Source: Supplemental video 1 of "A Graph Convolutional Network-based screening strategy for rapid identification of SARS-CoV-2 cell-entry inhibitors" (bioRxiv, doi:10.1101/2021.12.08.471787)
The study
The authors use a machine-learning model to pick compounds that may block endocytosis dependent on cell surface heparan sulfate proteoglycans, then test them in cultured human cells with fluorescent alpha-synuclein fibrils and SARS-CoV-2 pseudotyped particles. Because this uptake also needs the actin network under the plasma membrane, they check whether compounds act on actin.

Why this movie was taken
It belongs to a set of three live-cell movies comparing untreated cells with cells given one compound, NCGC00115755-02. Cells express GFP-tagged Tractin (green), a reporter that binds actin, so green shows where actin filaments are. It is a single-channel, single-panel view, 20 frames, 396 by 396 pixels. The file's caption does not give the treatment; as the first of the set it is probably the untreated control, but this is not certain. The cell line is not stated for the movies (U2OS is used for the paper's fixed-cell actin staining). Frame interval and scale are not given.

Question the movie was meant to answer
How is actin arranged in these living cells, and how, if at all, do the labelled structures change or move over time?

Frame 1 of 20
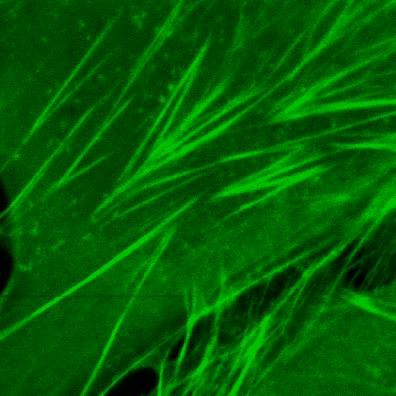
These are flat, adherent human cells whose actin filaments are reported by GFP-Tractin, along with a haze that is probably unbound reporter plus thin cortical meshwork. In cells like these, actin bundles crosslinked by alpha-actinin and pulled by myosin II form stress fibres, usually anchored to the substrate through focal adhesions, while a finer, fast-turning-over network under the membrane helps bend it and drive endocytosis. Uptake through heparan sulfate proteoglycans depends on that cortical network, so the set of movies asks whether the compound disturbs actin; this one probably shows the untreated baseline.

At the start the cytoskeleton is well assembled and apparently under tension. The main cell carries long, straight stress fibres, mostly running along a shared axis, and several converge into bright, tapered tips that are probably adhesion sites, though no adhesion marker is present. Along its border with the adjacent cell, a thick actin cable bows inward between points where fibres branch off, as expected of a contractile edge held at discrete anchors. Thin strands cross the narrow gaps there; they could be retraction fibres or cell–cell contacts. Small puncta between the stress fibres may be cortical actin patches or actin-coated vesicles, but a single frame cannot separate these, nor show turnover.

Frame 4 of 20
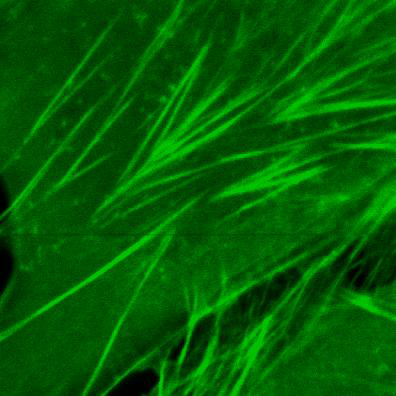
The stress-fibre network holds steady over these frames. The long bundles keep their paths, branch points and tapered ends, and the curved cable along the cell border neither straightens nor retracts; a thick bundle in the neighbouring cell is forked from the start and does not change. With load-bearing fibres in place and none seen snapping or dissolving, contractile pull and anchorage are probably near balance. Individual actin subunits could still be exchanging, because a uniformly bound reporter cannot show turnover inside a bundle of constant shape.

The finer actin and the cell margin are less fixed. The largest cell-free gap along the border loses about a tenth of its visible area by frame 4, as the main cell's margin creeps over it, probably by thin membrane spreading. Deeper in the main cell, a brighter spot forms on one long stress fibre in frame 4, which would suit local actin assembly or a vesicle lodging against the bundle. Puncta beside the paired stress fibre persist, while the faintest ones elsewhere are too close to noise to follow.

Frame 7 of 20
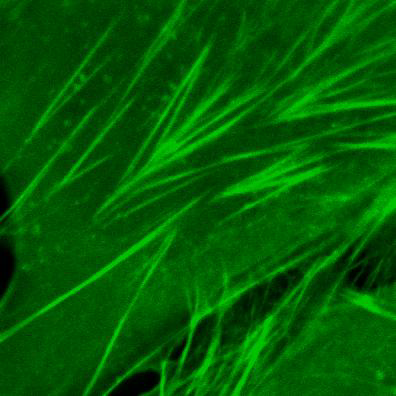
A patch of actin on one long stress fibre is reorganising while the fibre itself keeps its path. The spot there is brightest in frame 5, then gives way in frames 6 and 7 to puncta set around small rounded spaces low in reporter, wedged between this fibre and a thinner one that joins it. Actin-coated vesicles would look like this, with the reporter kept out of their lumen, but so would a mesh of short actin links between the two fibres; without a membrane or cargo marker they cannot be called endocytic. In the neighbouring cell, weak nearby spots are replaced by one compact punctum about twice as bright, which also suits local actin assembly or a vesicle coming into focus.

The border scaffold does not split or recoil. The fainter strand running beside the cable, with a strip low in reporter between them, has been there since frame 1 along the same length, so it is a standing second bundle or thinned margin. The neighbour's fork becomes slightly clearer, a small change that focus could explain. The large cell-free gap keeps narrowing, to about five sixths of its starting visible area, so the margins are still spreading while the anchors hold.

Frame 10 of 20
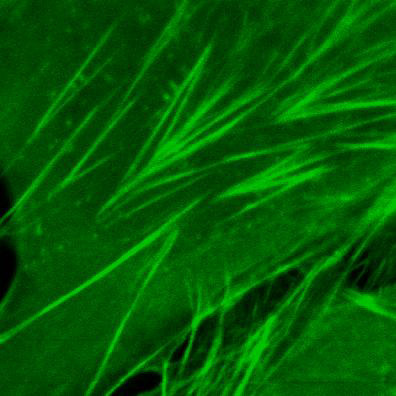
The actin scaffold stays close to mechanical balance: the long stress fibres keep their tapered ends and branch points, and a slow common sideways shift of the field is probably drift. At the cell border the cable and its parallel strand are unchanged, but finer material is being lost from the gaps below. The faint reporter-positive film under the cable dims, and the second bridging strand becomes thinner where it meets the cable. Its attachment holds, so actin may be leaving the strand, or load may be passing to other anchors. The largest cell-free gap meanwhile narrows to about three quarters of its starting visible area.

The small actin structures change more. Beside the paired stress fibre a few puncta become more distinct, one looking short and elongated. In the cluster on the other fibre, one punctum fades by frame 10 while the rounded low-reporter spaces stay. The neighbour's bright punctum peaks in frame 8 and dims through frames 9 and 10. Local actin assembly and disassembly could explain this, as could vesicles moving through the focal plane. Fine actin can thus change while the load-bearing bundles hold, although uptake itself is not shown.

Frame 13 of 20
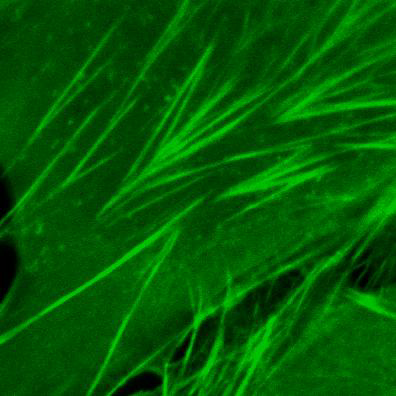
The margin of the main cell beside the branch point is gathering actin into a new edge bundle. Where a faint strand bordered a film-covered slit next to the first bridging strand, the film clears, the slit reaches closer to the branch point, and the strand along it brightens by about two fifths between frames 9 and 13. Cortical actin may be condensing into a cable as the free edge takes load; in U2OS cells, myosin II pulses can gather cortical meshwork into bundles (PMC7877910), but myosin is not labelled here. Folding of the thin margin could look similar. The larger cell-free gap is now about two thirds of its starting visible area, and its far margin has begun to bulge inward.

The long stress fibres stay anchored and smooth. The fibre beneath the forked-looking tip has a thin middle between two thicker ends, as it has had from the start, so it may be two overlapping bundles. The cable, its parallel strand and the bridging strands stay attached. Beside the paired stress fibre the puncta become less distinct by frame 13. On the other fibre, a bright node reforms in frame 11 where the cluster lay and then weakens, so that site is active more than once.

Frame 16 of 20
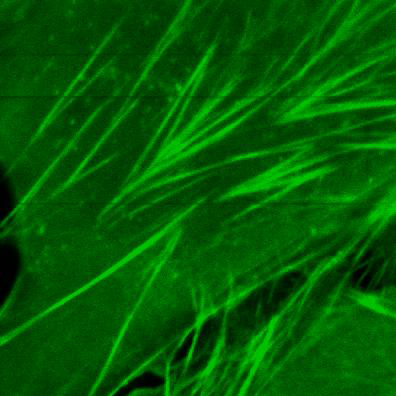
A thin reporter-positive sheet pushes into the large cell-free gap from its far side. It bulges in from frame 14 and by frame 16 has helped cut the visible gap to little more than half its starting area, while the main cell's margin also closes in. A protrusion driven by branched actin assembly would suit this, though the sheet carries no bright actin rim and its owner lies mostly outside the view. Nearby, the new edge bundle beside the slit keeps brightening and now runs as a clear cable to the branch point. The margin is thus both spreading and bundling while the stress fibres, the curved cable and its parallel strand keep their relative positions.

Small structures also appear. A punctum near the lower side of a long single fibre's tip becomes distinct in frame 14 and stays. On the cell-body side of the border cable, another that is hardly distinguishable in frames 13 and 14 brightens in frame 15 and persists in frame 16. Puncta become prominent again beside the paired stress fibre, one lying against it in frame 16. Local actin assembly on the cortex would fit, as would vesicles arriving in focus; uptake remains unproven.

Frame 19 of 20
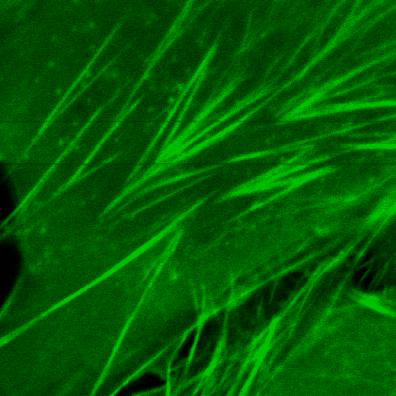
The sheet that entered the large cell-free gap reaches its furthest point in frame 17, when the visible gap is about half its starting area, and then draws back in frames 18 and 19. An advance followed by partial withdrawal suits a protrusion that failed to gain a firm adhesion, although a sheet lifting out of focus would also dim. The edge bundle beside the slit stays bright. Along the border, the middle stretch of the curved cable is dimmer and narrower than it was around frame 10, while the cell's diffuse signal has barely changed, so that stretch has probably lost actin or shared it with other bundles. It remains attached.

On the cell-body side of the cable, the small actin-rich spot looks larger and brighter in frames 17 and 18 and lies a little further along than in frame 16, then becomes a broader, flatter patch by frame 19. A cortical patch that assembles and then disperses would fit, as would a moving vesicle or several spots merging. The punctum near the single fibre's tip strengthens, and those beside the paired stress fibre persist. The long stress fibres stay continuous; the step in one of them in frame 19 coincides with a scan line.

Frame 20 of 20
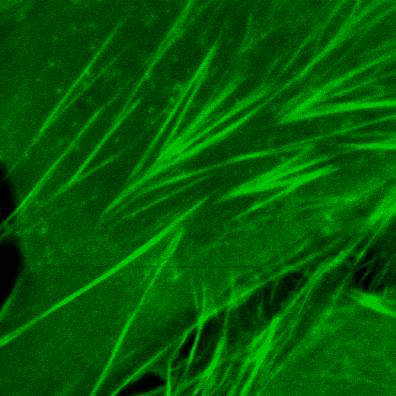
The small actin structures are still changing at the end of the movie, while the stress fibres hold. The flat patch on the cell-body side of the border cable is replaced by two spots, one near its old position and one deeper in the cell. The patch may have split, or one actin-coated vesicle may have moved away from another. New local assembly or a focus change could look the same, and one frame cannot show direction. The punctum near the single fibre's tip persists, and the long stress fibres are smooth and continuous.

At the cell border, the sheet in the large gap has withdrawn further, so the gap reopens to about three fifths of its starting visible area. In the smaller gap on the other side of the cable, one bundle from the main cell now ends in its brightest tip of the movie. A dim stretch separates that tip from the bundle's continuation, as it already did more faintly in frame 1, so actin has built up at the tip without a clear snap. The curved cable and the bridging strands by the branch point remain attached. The system ends with a stable, apparently tensioned interior and a margin that is still reshaping; neither uptake nor subunit turnover is shown.

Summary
These adherent cells maintain two actin systems, reported by GFP-Tractin. Stress fibres, which myosin II normally pulls against adhesions, hold their paths, branch points and tapered ends from frame 1 to 20 apart from slow shared drift, so pull and anchorage are probably balanced. None is seen to break.

The finer actin is more changeable. A spot on one stress fibre peaks in frame 5, gives way to puncta around rounded low-reporter spaces in 6–10, and brightens again in frame 11. Another punctum appears near the border cable in frame 15, enlarges in 17–18, flattens in 19 and is replaced by two spots in 20. These may be cortical patches or actin-coated vesicles.

The cell margin remodels most. The largest cell-free gap narrows steadily, a thin sheet enters it from the far side in frames 14–17, and the visible gap falls to about half its starting area before reopening to three fifths by frame 20. Beside the branch point, a film clears from a slit and a faint edge strand becomes a bright bundle from about frame 10. One bridging strand and the middle of the border cable grow thinner. The fainter strand beside the cable is present from frame 1, so it is not a product of splitting.

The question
The movie answers the question partly. It shows clearly that actin is arranged as long, converging stress fibres, a curved border cable with a parallel strand and bridging strands, and puncta within a diffuse haze (frame 1). Frames 1, 7, 13 and 20 show that the main fibres persist, frames 4–11 and 14–20 show changing puncta, and frames 9–20 show the margin bundling, spreading and withdrawing.

It does not resolve the cortical network beneath the haze or subunit turnover, and puncta cannot be told from vesicles or focus changes. Treatment is unconfirmed. In U2OS cells carrying the same kind of reporter, sunitinib adds actin filaments at the periphery, while BNTX disrupts them and the edge shrinks (PMC7610239), so the margin is where a compound's effect would need to be read. Margin change here, if this is the control, is the background against which that must be judged. The other two movies show different cells that also keep their main fibres, so the set alone does not establish a treatment effect. Without a frame interval, no rates can be given, and F-tractin itself can promote bundling at high expression (PMC11809415).

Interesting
1. Puncta recur beside the paired stress fibre (frames 1, 10, 16, 20), and the site on another fibre becomes bright more than once (frames 5, 11). Stress fibres might locally promote actin assembly or capture vesicles. Confidence is moderate for the recurrence, low for the cause. Imaging clathrin, cargo and a membrane marker with GFP-Tractin in fast z-stacks, and comparing puncta density near and away from fibres, would test this.

2. An edge bundle brightens beside the branch point while one bridging strand and the middle of the cable thin (frames 1, 10, 20). Load may be shifting between anchors, with myosin II condensing cortical actin at the newly freed edge. Confidence is high for the brightening, moderate for the thinning, low for the mechanism. Labelled myosin II with laser cutting of each bundle would test it; vinculin and cadherin markers would distinguish substrate from cell–cell anchors.

3. A thin sheet enters the large cell-free gap and then partly withdraws (frames 13, 17, 20). Drift runs mostly sideways along the field's edge there, so it does not explain the closure. A protrusion that failed to adhere is one reading, a sheet lifting from the focal plane another. Confidence is high for the entry and dimming, low for the cause. A wider field with a membrane marker, an adhesion marker and an Arp2/3 inhibitor would test this.

